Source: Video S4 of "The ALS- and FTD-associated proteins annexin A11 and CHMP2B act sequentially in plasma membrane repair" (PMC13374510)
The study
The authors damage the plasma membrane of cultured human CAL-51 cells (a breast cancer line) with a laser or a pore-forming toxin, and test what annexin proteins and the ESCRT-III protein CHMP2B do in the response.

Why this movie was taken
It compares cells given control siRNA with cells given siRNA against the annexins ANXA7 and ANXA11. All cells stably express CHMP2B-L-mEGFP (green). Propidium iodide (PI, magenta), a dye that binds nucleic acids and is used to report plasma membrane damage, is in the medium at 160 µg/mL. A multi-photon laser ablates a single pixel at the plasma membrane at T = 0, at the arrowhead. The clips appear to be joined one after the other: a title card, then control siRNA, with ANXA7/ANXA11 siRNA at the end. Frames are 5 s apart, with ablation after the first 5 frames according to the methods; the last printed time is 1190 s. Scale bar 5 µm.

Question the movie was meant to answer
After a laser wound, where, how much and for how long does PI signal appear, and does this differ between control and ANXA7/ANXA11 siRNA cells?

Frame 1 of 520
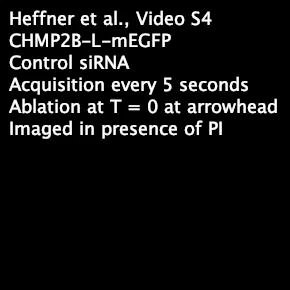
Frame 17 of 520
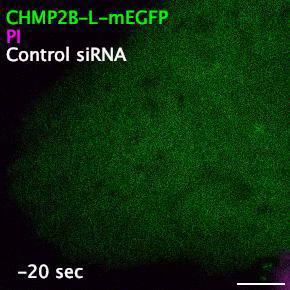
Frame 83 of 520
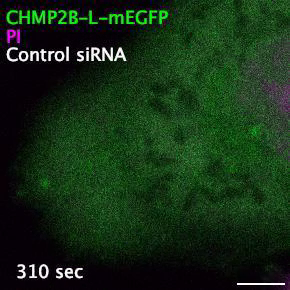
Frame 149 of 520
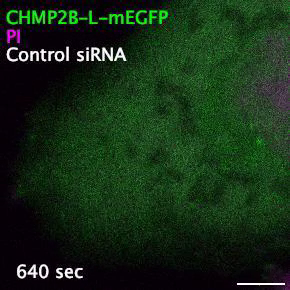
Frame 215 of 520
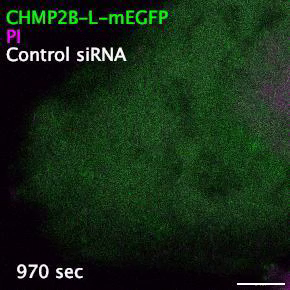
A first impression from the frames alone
A single-pixel wound triggers a wide field of CHMP2B spots in the control but a compact assembly in the depleted cell. At 45 s the control has many separate CHMP2B spots over roughly 15 µm of margin and also well inside the edge, far beyond a point wound. By 120 s only a few remain, at the wound and along an inner arc. The depleted cell at comparable times gathers most CHMP2B in one ring-like body, although its PI burst is larger. Inference: annexins might spread or subdivide the membrane response over the calcium-exposed area, so their loss would change the geometry of ESCRT-III recruitment rather than its amount. Alternatives are that the control plane lies close to a thin upper or lower membrane and catches spots en face, or that wound size differs.

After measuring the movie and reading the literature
Repair-protein spots close in on a wound
After a pinpoint laser wound, spots of the repair protein CHMP2B appear micrometres away and then ever closer to the wound, in the one control cell and, on a smaller scale, in the one annexin-depleted cell shown, so the supposed 'wide field versus compact body' contrast largely compares different moments of a similar process.

What could not be tested comes first: there is one cell per condition, no z-stack, no calcium reporter and no matched wounds, so the cause of any difference in spread between these two cells is open.

The first reader was right about the control. CHMP2B spots appear over a wide field: none before the wound, 25 at 45 s, mostly 3 to 11 um from it, and 8 by 120 s.

The contrast with the ANXA7/ANXA11-depleted cell is weaker than it looked. At 20-40 s that cell also has separate spots along the margin and inside, as the paper's own 35 s panel of the same cell shows. Their median distance falls from 6.5 um at 20 s to 1.3 um at 55 s, and the bright body forms at 40-45 s. New spots tend to appear nearer the wound with time in both cells (rho -0.47, -0.62). Without the central 2 um this holds well in the control (p 0.0005) and moderately in the depleted cell (p 0.015), where it fails at the strictest threshold. The control field remains wider and slower, so a real difference in this pair is not denied. Early PI spread was smaller, not larger, in the depleted cell, though entry lasted longer.

Of five other movies, one (S3) shows a clear contracting band. S5 is suggestive by eye but not statistically. S2, without siRNA, and the first S1 clip are compact, so compactness is not a mark of annexin loss. The ranking of spot spread with early PI spread in three cells hints at wound size or geometry, no more.

One detail is useful. Spots that can be matched within 0.5 um between frames do not drift inward in the control or S3 (83 and 161 pairs, well above chance), while the field contracts. That suggests assembly and loss in place. Fast-moving spots would escape this test, and the depleted cell has too few pairs.

The source paper already reports the wave at lamellipodium edges and broad recruitment brought to a focus. It also bears on the annexin idea with the opposite sign: depleted cells carrying ANXA11 that cannot assemble mostly fail to focus CHMP2B, although that is not plain depletion. A worm study finds wide puncta fields at large wounds and focal ones at small wounds and cites this wave; ANXA4 and ANXA6 behave similarly in muscle cells. The finding is partly real, essentially in the source paper, and its proposed mechanism is not supported. Only persistence of the wave after depletion, seen in one cell, is left as a modest lead.

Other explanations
1. Annexins spread or subdivide the response (reader's inference): about 10%. For: the one depleted cell has a narrower field. Against: it does have a field; S2 and S1 are compact with annexins; in Fig. S4F focusing was seen in about 90-100% of the ANXA11-mCh groups but about 5-12% of depleted cells with non-assembling ANXA11 mutants (my reading of the plot, n 9-13 cells per group). Limit: those cells carry mutant ANXA11, not plain depletion; and in Fig. 4A depleted cells without rescue form one bright body.
2. Plane and cell shape (thin lamella seen en face): likely contributor, about 50%. The paper places the wave at lamellipodium edges. Alone it does not explain inward order. Untested: no z-stack.
3. PI bleed-through or display artefact: under 3%. Discrete spots, 0 before wounding, also in S3 without PI. PI raises diffuse green near the wound at 5-15 s and may hide weak early spots there, which could exaggerate the inward timing in the PI cells but not in S3.
4. Shrinking calcium zone sets the front: about 35%, untested. In S3 CHMP2B lies outside ALG-2 at 60 s (6.0 against 3.5 um) and converges by 125-150 s, with few spots at 150 s. Against: recruitment persists without external calcium.

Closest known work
Nearest: PMC13374510 (source, opened): reports the wave and broad-to-focus recruitment; attributes failed focusing to loss of ANXA11 assembly, opposite to the reader's inference. Left as new: only the wave after plain depletion (1 cell) and the immobility of matched spots.
PMC13762749 (opened, passages): worm large wounds give VPS-32 puncta over tens of um, small wounds give focal puncta; explicitly compared with the CHMP2B 'directional puncta waves'. Differs: ring lasting hours, puncta that move and fuse.
PMC8877144 (opened, passages): ANXA4 and ANXA6 reach muscle wounds as waves, ANXA4 from about 20 um away; other protein and cell.
PMC6491720 (opened, passages): ANXA7 loss impairs CHMP4B recruitment in MCF7; not spread.
PMC13486606 (opened, passages): ANXA11 or sorcin loss blocks CHMP4B recruitment in U2-OS; spread not treated in passages read.

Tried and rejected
Inward trend in the depleted cell at 7 MAD outside 2 um: absent (0.05, n=14); at 5 MAD p 0.051. Trend restricted to 2-8 um: not significant in the control (p 0.34), present in S3 at 6 MAD (p 0.014) but not at 5 MAD (p 0.18) or quite at 7 (p 0.057). S3 whole range is significant at all thresholds but weak at 5 MAD (-0.20).
S2: no trend. S5: noise gives 16-28 spots per frame everywhere; no trend at 5-6 MAD (p 0.23, 0.07), p 0.03 at 7 MAD, lost beyond 2 um (p 0.17).
Spot motion with a 2 um radius: mostly chance matches (S3 243 against 210) and a slight inward drift, strongest in the depleted cell (-0.24 +/- 0.10, 18 pairs, 17 by chance), so transport there is not excluded. S5 at 1 um: -0.104 +/- 0.052, 32 pairs.
S3 counts at 250 s beyond 15 um ignored (other movement). Amount of CHMP2B not compared: expression and display differ.

